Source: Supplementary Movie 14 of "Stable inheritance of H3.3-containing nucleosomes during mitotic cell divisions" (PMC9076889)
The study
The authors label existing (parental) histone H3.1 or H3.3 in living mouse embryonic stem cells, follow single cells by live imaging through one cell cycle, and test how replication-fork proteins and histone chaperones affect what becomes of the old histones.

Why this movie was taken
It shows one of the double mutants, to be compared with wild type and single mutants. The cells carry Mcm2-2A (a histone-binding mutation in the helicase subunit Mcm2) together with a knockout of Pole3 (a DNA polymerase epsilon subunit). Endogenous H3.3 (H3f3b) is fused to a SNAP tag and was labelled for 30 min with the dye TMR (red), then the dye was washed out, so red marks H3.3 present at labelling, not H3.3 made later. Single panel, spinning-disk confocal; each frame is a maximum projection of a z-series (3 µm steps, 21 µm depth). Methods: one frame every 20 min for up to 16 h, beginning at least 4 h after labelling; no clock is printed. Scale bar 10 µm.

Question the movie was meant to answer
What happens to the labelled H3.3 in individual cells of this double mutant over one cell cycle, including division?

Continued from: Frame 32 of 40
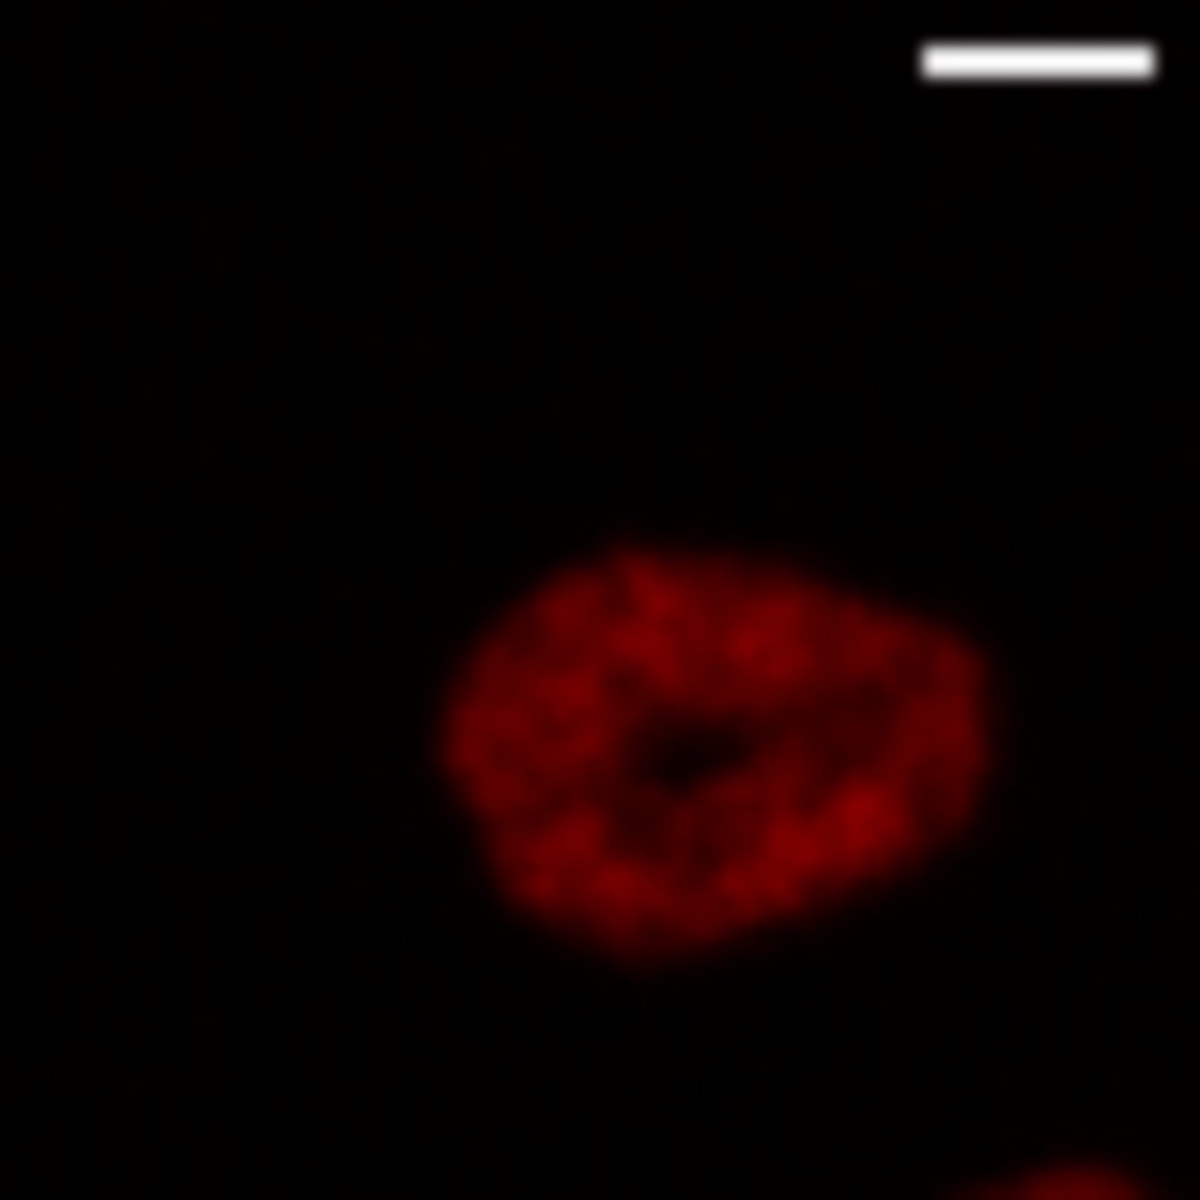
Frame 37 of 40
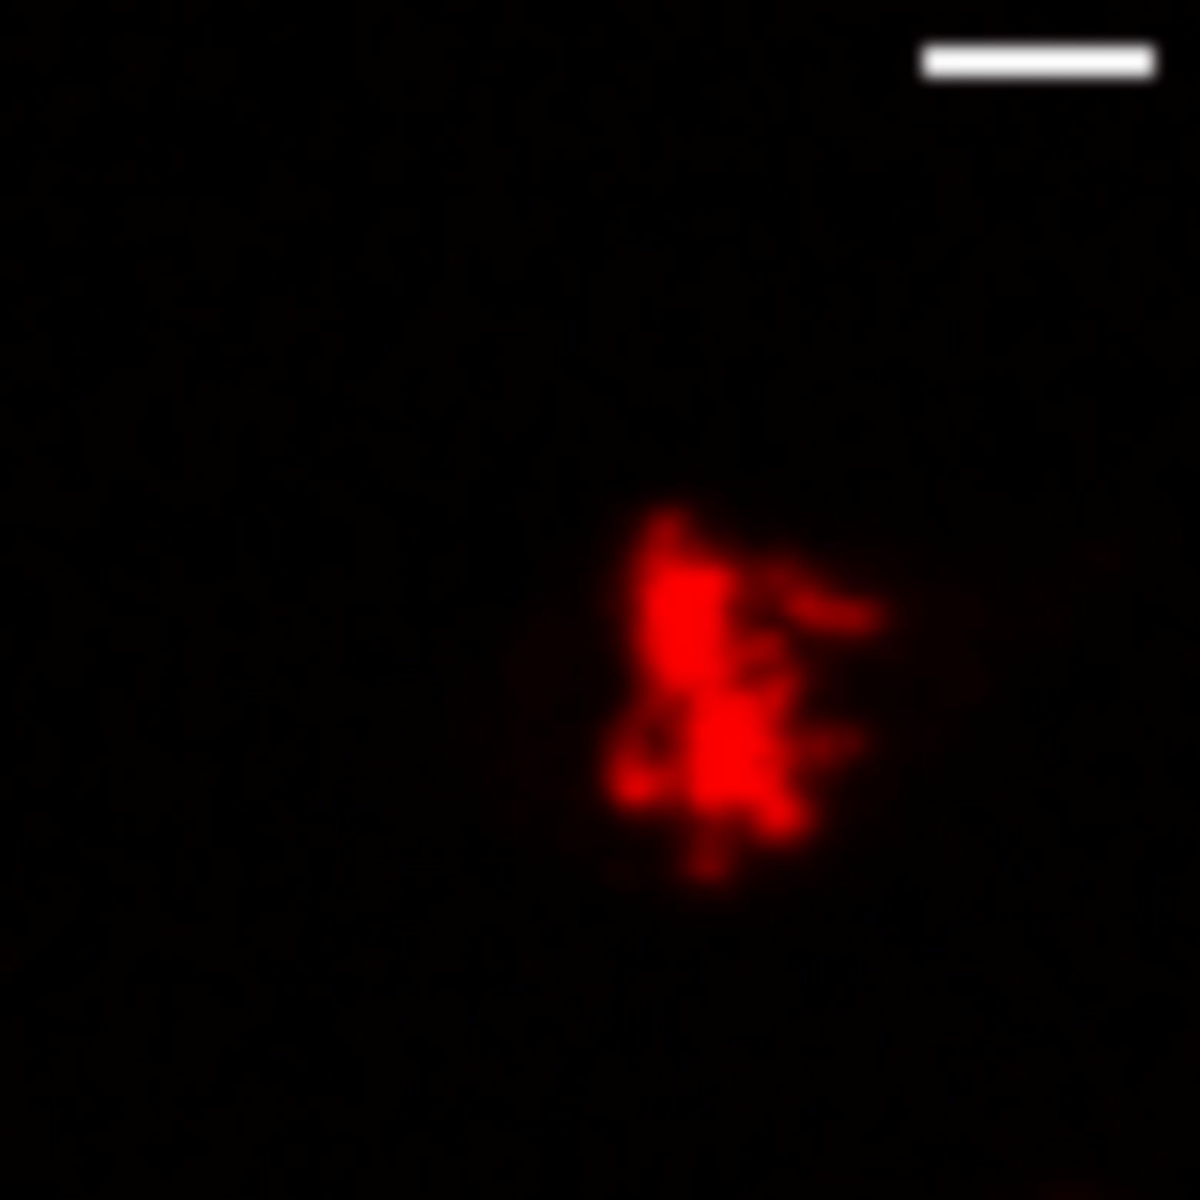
The central cell enters mitosis and packs its surviving old H3.3 into condensed chromosomes. For about 60 min it stays in interphase while the notch reopens. Its chromatin is more coarsely beaded by 80 min, suggesting prophase, and 20 min later the nucleus has become an intense, irregular band about 16 µm long with chromosome arms projecting from both sides. This is probably late prometaphase: the envelope has broken down and spindle microtubules are gathering chromosomes, though some have not aligned. No sister sets have separated. Late arrival of mitosis supports G2 for the clumpy texture seen earlier.

At least 16 h after labelling, this cell has probably completed most or all of S phase with labelled H3.3 present, so a substantial pool persists despite both mutations. In the last frame before condensation, the signal summed over the projected nucleus is still about nine-tenths of its starting value, without correction for bleaching. The condensed chromosomes cannot be compared in the same way, because they overlap in projection and their core is saturated; compaction explains their brightening. A very faint haze around the chromosomes may be unbound H3.3 or blur, but most label is chromosomal.

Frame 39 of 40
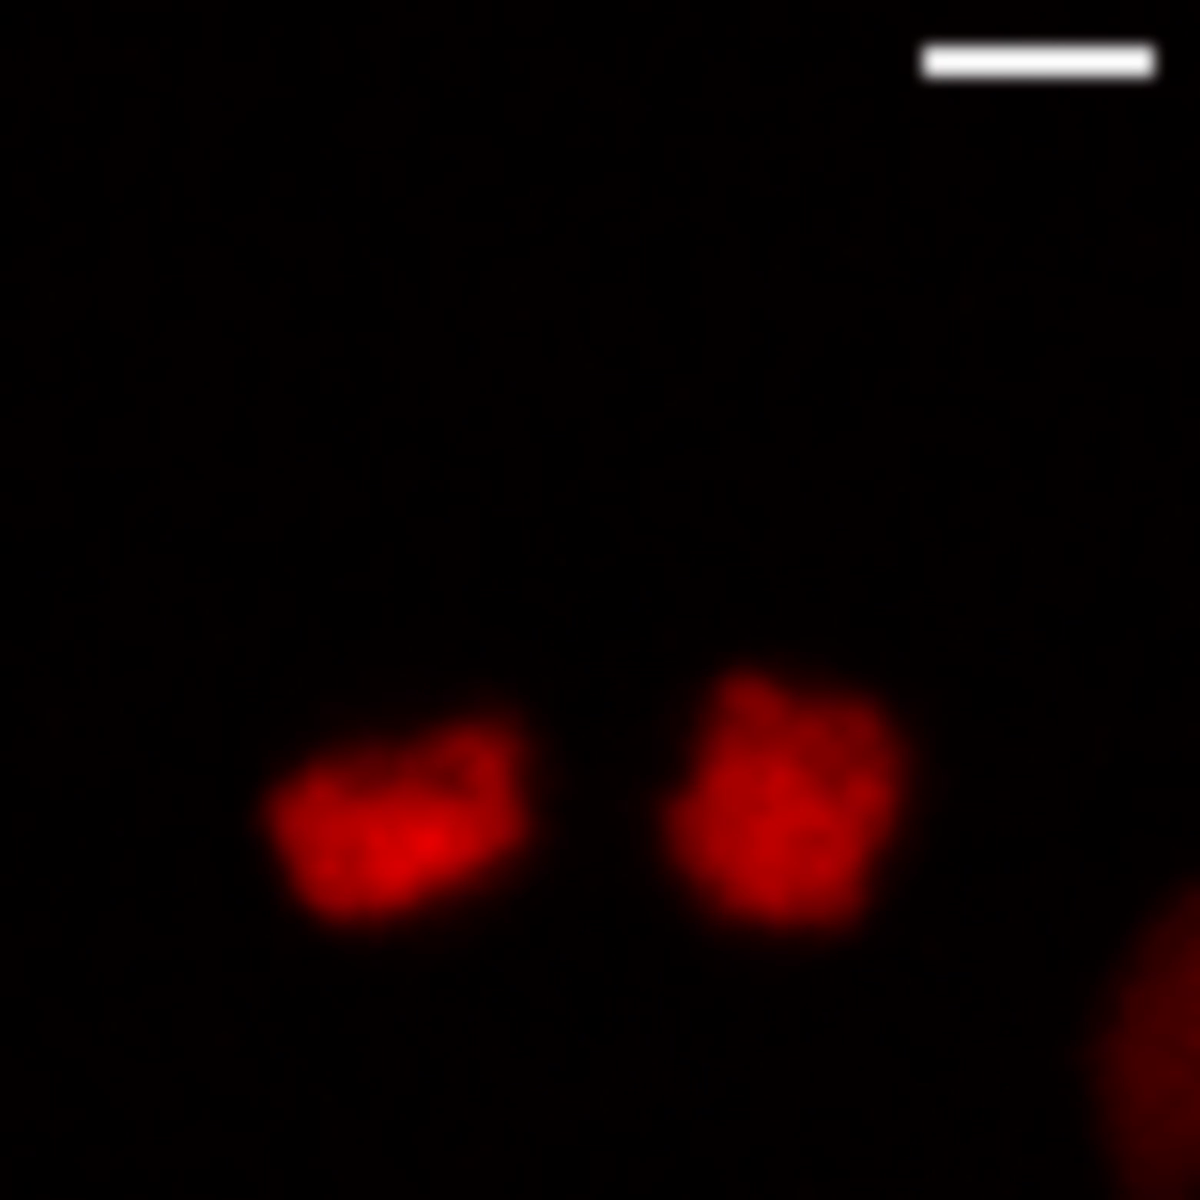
The central cell aligns its chromosomes, divides, and passes old H3.3 to both daughters. Within 20 min the stray arms are drawn into a compact metaphase plate about 15 µm long, as spindle microtubules finish congression. By 40 min two separate nuclei lie about 16 µm apart, on an axis roughly perpendicular to that plate, so anaphase fell between frames. No labelled bridge or lagging chromosome remains, and this quick passage gives no sign of a prolonged mitotic arrest.

Both daughters are angular and dimmer than the plate, as expected when chromosomes decondense in telophase or early G1 and spread their H3.3 through more space. One is smaller and slightly brighter, the other larger and dimmer, and their summed projected signals differ by only about a tenth, so they received similar shares as far as a projection can tell. Together they carry about nine-tenths of the signal seen in the last interphase frame, so mitosis sheds little old H3.3. Whole-nucleus signal cannot show how old H3.3 was divided between leading and lagging strands, since each daughter receives a mixture of both kinds of chromatid segment.

The faint haze persists around the metaphase plate and is gone from most of the space around the new nuclei. It fades with distance from the chromosomes, as blur would, so unbound H3.3 is only possible.

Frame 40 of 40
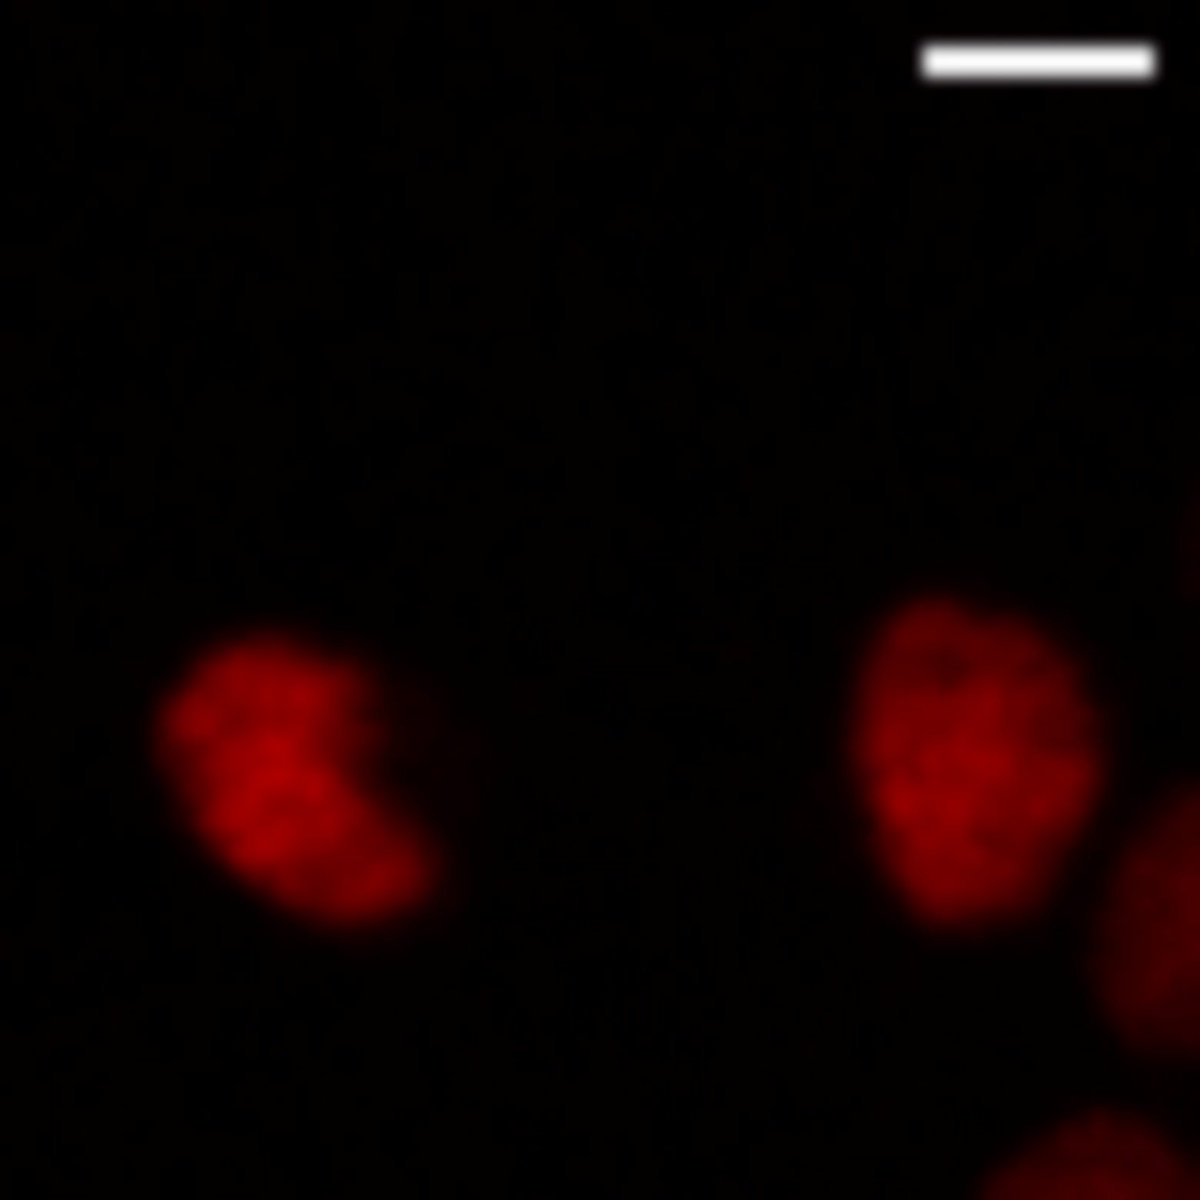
The two daughters enter early G1 and keep their inherited old H3.3 in chromatin as their nuclei rebuild. Over 20 min the angular masses become smoother. The larger nucleus grows to about 14 by 10 µm and shows small dim pockets that may be re-forming nucleoli; the smaller lengthens into a kidney shape, indented on the side facing its sister. Both dim as they enlarge, but the signal summed over the pair hardly changes, so decondensation and nuclear import are probably spreading the same H3.3 through more volume.

The separation grows from about 16 to 29 µm as the nuclei move in opposite directions, so the daughters are probably spreading and crawling apart; abscission cannot be seen. A very faint haze in the indentation could be out-of-focus chromatin or unbound H3.3.

In this double mutant, most of the old H3.3 signal therefore persists to mitosis and reaches both daughters. Their summed projected signals now agree within a few per cent, and together amount to about 85% of the signal at the start of filming. Whether the missing part is loss, bleaching or projection, and whether it exceeds that in wild type, needs many cells.

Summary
H3.3-SNAP labelled before the wash cannot be replenished, so TMR follows old H3.3 alone. In other work, Mcm2 and Pole3–Pole4 return old histones to the lagging and leading strands; this cell lacks normal function in both routes.

From 0 to about 11 h 20 min, the central cell stays in interphase with old H3.3 in chromatin, while its soft nucleus folds, unfolds and shuttles. Between frames 1 and 32 (0 and 10 h 20 min), average H3.3 brightness falls by about 40% as the projected nucleus grows by more than half, but the signal summed over it falls by only about 8%. Dilution in a growing nucleus therefore explains most of the dimming; loss or bleaching may explain the rest. From about 9 h 20 min the chromatin becomes steadily clumpier. A neighbour condenses its chromosomes at 8 h.

The central cell probably enters prophase near 11 h 40 min, is in prometaphase at 12 h and metaphase at 12 h 20 min, and has divided by 12 h 40 min. At 13 h both daughters are rebuilding labelled nuclei.

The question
The movie answers this for one cell. It keeps old H3.3 through about 12 h of interphase (frames 1–36), with about 90% of the summed signal left at the end, carries it on condensed chromosomes (37–38), and passes it to both daughters in nearly equal amounts (39–40), together about 85% of the start. Old H3.3 therefore does not disappear wholesale when both routes are impaired. S phase is inferred, because nothing marks replication; but cycles of these cells average about 11 h with a G1 of about 1.5 h in another line (PMC13641764), so 12 h of interphase probably includes most of it.

For comparison, daughters keep about 87% and 107% of the starting signal in two wild-type movies of this study, about 75% in Pole3-knockout and Mcm2-2A cells, and about 80% in an Mcm2-2A plus Pole4-knockout cell. These are single cells in maximum projection, without bleaching correction, and the spread between the two wild-type cells is as large as most of the differences, so they cannot show a genotype effect. In other work, acute POLE4 loss in MCM2-2A stem cells releases some old histones into the soluble pool (PMC11837984), so a modest loss here is not excluded. Strand-level inheritance is not resolved. Integrated z-stacks corrected for bleaching across many cells are needed.

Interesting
1. The central nucleus folds deeply and reverses direction within 20–40 min (frames 6–20). Low lamin A/C and uneven cytoskeletal force could explain this. The deformation is clear, but its cause is not. Wild-type nuclei in this study also notch and can shift up to 10 µm in 20 min, so a link to genotype is unsupported. Imaging the envelope and actin, with myosin inhibition or added lamin A, would test the cause.

2. The chromatin clumps gradually over more than 2 h before mitosis (frames 29–36), whereas two wild-type cells do so only in about the last 40 min. A longer G2 or slow condensation, perhaps after difficult replication, could explain it, as could a flatter nucleus. The trend is clear in this cell, but a mutant effect is only a guess. A replication or G2 marker in many cells of each genotype would test it.

3. The sister nuclei differ in shape and brightness, yet their summed signals differ by about 10% at frame 39 and agree within a few per cent at frame 40. The difference is therefore mostly packing rather than unequal inheritance. Summed z-stacks with a DNA marker over many divisions would confirm this.

4. A very faint haze surrounds the mitotic chromosomes (frames 37–38) and lies in one daughter's indentation (frame 40). It could be unbound old H3.3, or only blur. A weaker rim also surrounds wild-type mitotic chromosomes, so it is not clearly a mutant effect. Confidence is low. Thinner optical sections, photobleaching recovery and HIRA or DAXX depletion would help.

